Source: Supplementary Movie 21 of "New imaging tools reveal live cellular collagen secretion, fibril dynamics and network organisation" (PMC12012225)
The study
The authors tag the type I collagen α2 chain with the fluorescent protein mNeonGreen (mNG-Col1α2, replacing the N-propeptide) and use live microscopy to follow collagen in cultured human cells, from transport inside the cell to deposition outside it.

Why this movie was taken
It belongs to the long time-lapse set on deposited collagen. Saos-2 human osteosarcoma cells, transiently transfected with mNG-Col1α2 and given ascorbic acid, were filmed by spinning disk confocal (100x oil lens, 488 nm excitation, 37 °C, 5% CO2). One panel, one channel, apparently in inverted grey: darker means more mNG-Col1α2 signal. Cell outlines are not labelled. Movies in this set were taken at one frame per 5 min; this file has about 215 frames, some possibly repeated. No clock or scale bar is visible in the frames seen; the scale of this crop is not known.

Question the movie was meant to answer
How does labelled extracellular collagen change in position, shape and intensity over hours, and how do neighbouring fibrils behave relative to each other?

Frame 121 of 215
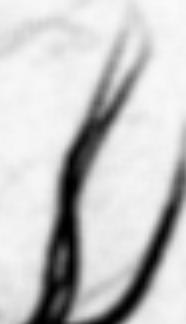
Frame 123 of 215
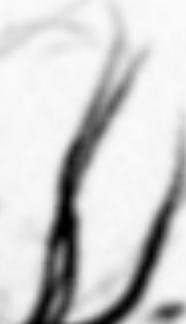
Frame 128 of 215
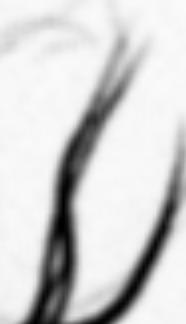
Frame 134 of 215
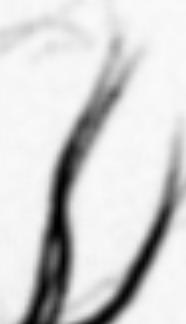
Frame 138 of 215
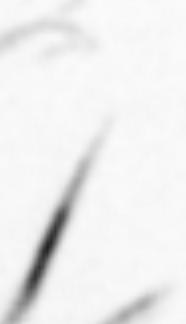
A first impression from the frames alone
Labelled cell material withdraws first and the fibrils are torn away about an hour later. Seen: the mNG-Col1α2 haze and mobile spots fall away at about frames 121-124 while the fibrils stay. The fibrils hold until about frame 133, then shift, straighten and leave by frame 139, while the upper arch is still present at frame 138. At the stated 5 min per frame, about 6 h of growth is lost in about 25 min, after a delay of roughly an hour. The retained arch argues against bleaching, general focus loss or stage jump. Inference: a retracting cell stays tethered to the fibrils it helped build and load rises until an anchor fails. The delay is the unexplained part.

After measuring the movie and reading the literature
Collagen fibrils loosen, then leave, after haze clears
In one recording, the glowing haze of cell material over new collagen cleared within about 10 minutes, fibrils stopped brightening, one pair zipped together and some ends faded, and about an hour later most fibrils in two of the views were pulled away by something that could not be seen.

What cannot be settled comes first: the cause. There is no cell marker, z-stack or uncropped field, and only one event was found, so the proposed tethered, retracting cell remains untested.

The first reader's sequence itself is real. Between frames 121 and 124 the diffuse label and moving spots vanish while the main fibrils keep their brightness and sharpness. Ten to twelve frames later, about an hour at the stated interval, the fibrils straighten, slide to the lower left and are gone by frame 139. The upper arch, offered as retained, holds to frame 140 and is gone by 143. That argues against a stage jump but makes it a late loss.

Movies 20 and 15 turned out to be crops of the same recording: their jitter matches this movie at zero lag only. Haze falls at the same frames in 3 of 3 crops. This widens the view but gives no independent repeat.

Those crops change the story of the delay. In Movie 15 one pair of crossing fibrils stays apart until frame 122 and zips from 123, stalls at 127-130, and its second limb is gone by 132; another fibril fades back from its end. In Movie 20 fibrils straighten, ends fade from about 125, and bulk loss begins at 134. So the hour holds stepwise release. Brightening also stops: slopes turn from positive to slightly negative in all three crops, and a free breakpoint fit places the turn at frame 122 in 2 of 3. Movie 20 gives 119 and its fibril signal halves with the haze, so it does not support the timing; part of its signal was probably cell-associated.

My reading is that departure of the cell ended collagen supply and mechanical hold, ends let go in turn, and a cell later pulled the network away. Haze begins to return in Movie 20 at 137-138, so a cell that rounded and re-spread, or a neighbour, fits about as well as the reader's version.

The paper shows this movie in Fig. 9E only up to well before the withdrawal. It reports the Movie 15 zippering (Figs 7F, 10) as a way fibrils organise, without noting that it starts as the haze clears. Figs 6 and 8 show neither withdrawal nor loss. Osteoblast imaging (PMC6759523) already shows cells distorting live collagen, so force on fibrils is ordinary. What is left as new is the order of events, from a single case.

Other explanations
1. Rounding, then re-spreading (for example mitosis), about 25%. FOR: gap of about 1 h; haze starts to return in Movie 20 at 137-138 and spots return in the main field at 145-147. AGAINST: no rounded cell or daughters seen.
2. A neighbouring cell takes the fibrils, about 20%. FOR: spots and haze enter Movie 20 at 136-139. AGAINST: bulk loss in Movie 20 starts at 134, before clear arrival.
3. Passive peeling and recoil after release, about 18% for the final removal, more likely for the early zippering. FOR: zippering and end fading start at the haze loss. AGAINST: final removal is abrupt and directional.
4. Medium or stage disturbance, about 5%. AGAINST: arch still at 134-139, sites fail at different times. A few pixels of shared horizontal jitter run throughout.
5. Focus, bleaching or display change for the haze loss, under 5%: main and Movie 15 fibrils keep brightness. A local height change in Movie 20 is not excluded.
6. Protease digestion, about 2%: structures translate as wholes; protease weakening of anchors is untested.

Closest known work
Nearest opened: PMC6759523 (passages): live GFP-collagen in osteoblast cultures; cells stretch, distort and push fibrils, and a fibril deformed by local cell motion straightens again. Same: cell forces move freshly made collagen. Left as new: the order haze loss, growth arrest, zippering and end fading, then removal, in one event.
PMC12012225 (source, opened in passages): same recording; reports zippering, straightening and looping, not their timing against withdrawal, nor the loss.
Not opened, abstracts only: PMC5478281 (axon shafts zipper under a tension-adhesion balance; analogy), PMC10104879 (mitotic cells reduce matrix adhesion), PMC3741624 (stem cells pull on new fibronectin fibrils).
Absence in print is weakly tested.

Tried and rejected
Bleaching, exposure and global focus (main and Movie 15 fibril brightness, sharpness and arch unchanged). Repeated frames (none). Independent replication in Movies 15 and 20 (rejected: same recording). Putting Movies 16 and 19 on the same clock (inconsistent offsets, not used). Slow leftward pre-strain of main fibrils before 133 (about 8 px, but Movie 15 drifts similarly). Tip speed as growth measure (tips meet crop edge and arch). Growth-arrest timing from Movie 20 (breakpoint 119, steep fall from lost cell-associated signal; not used as support).

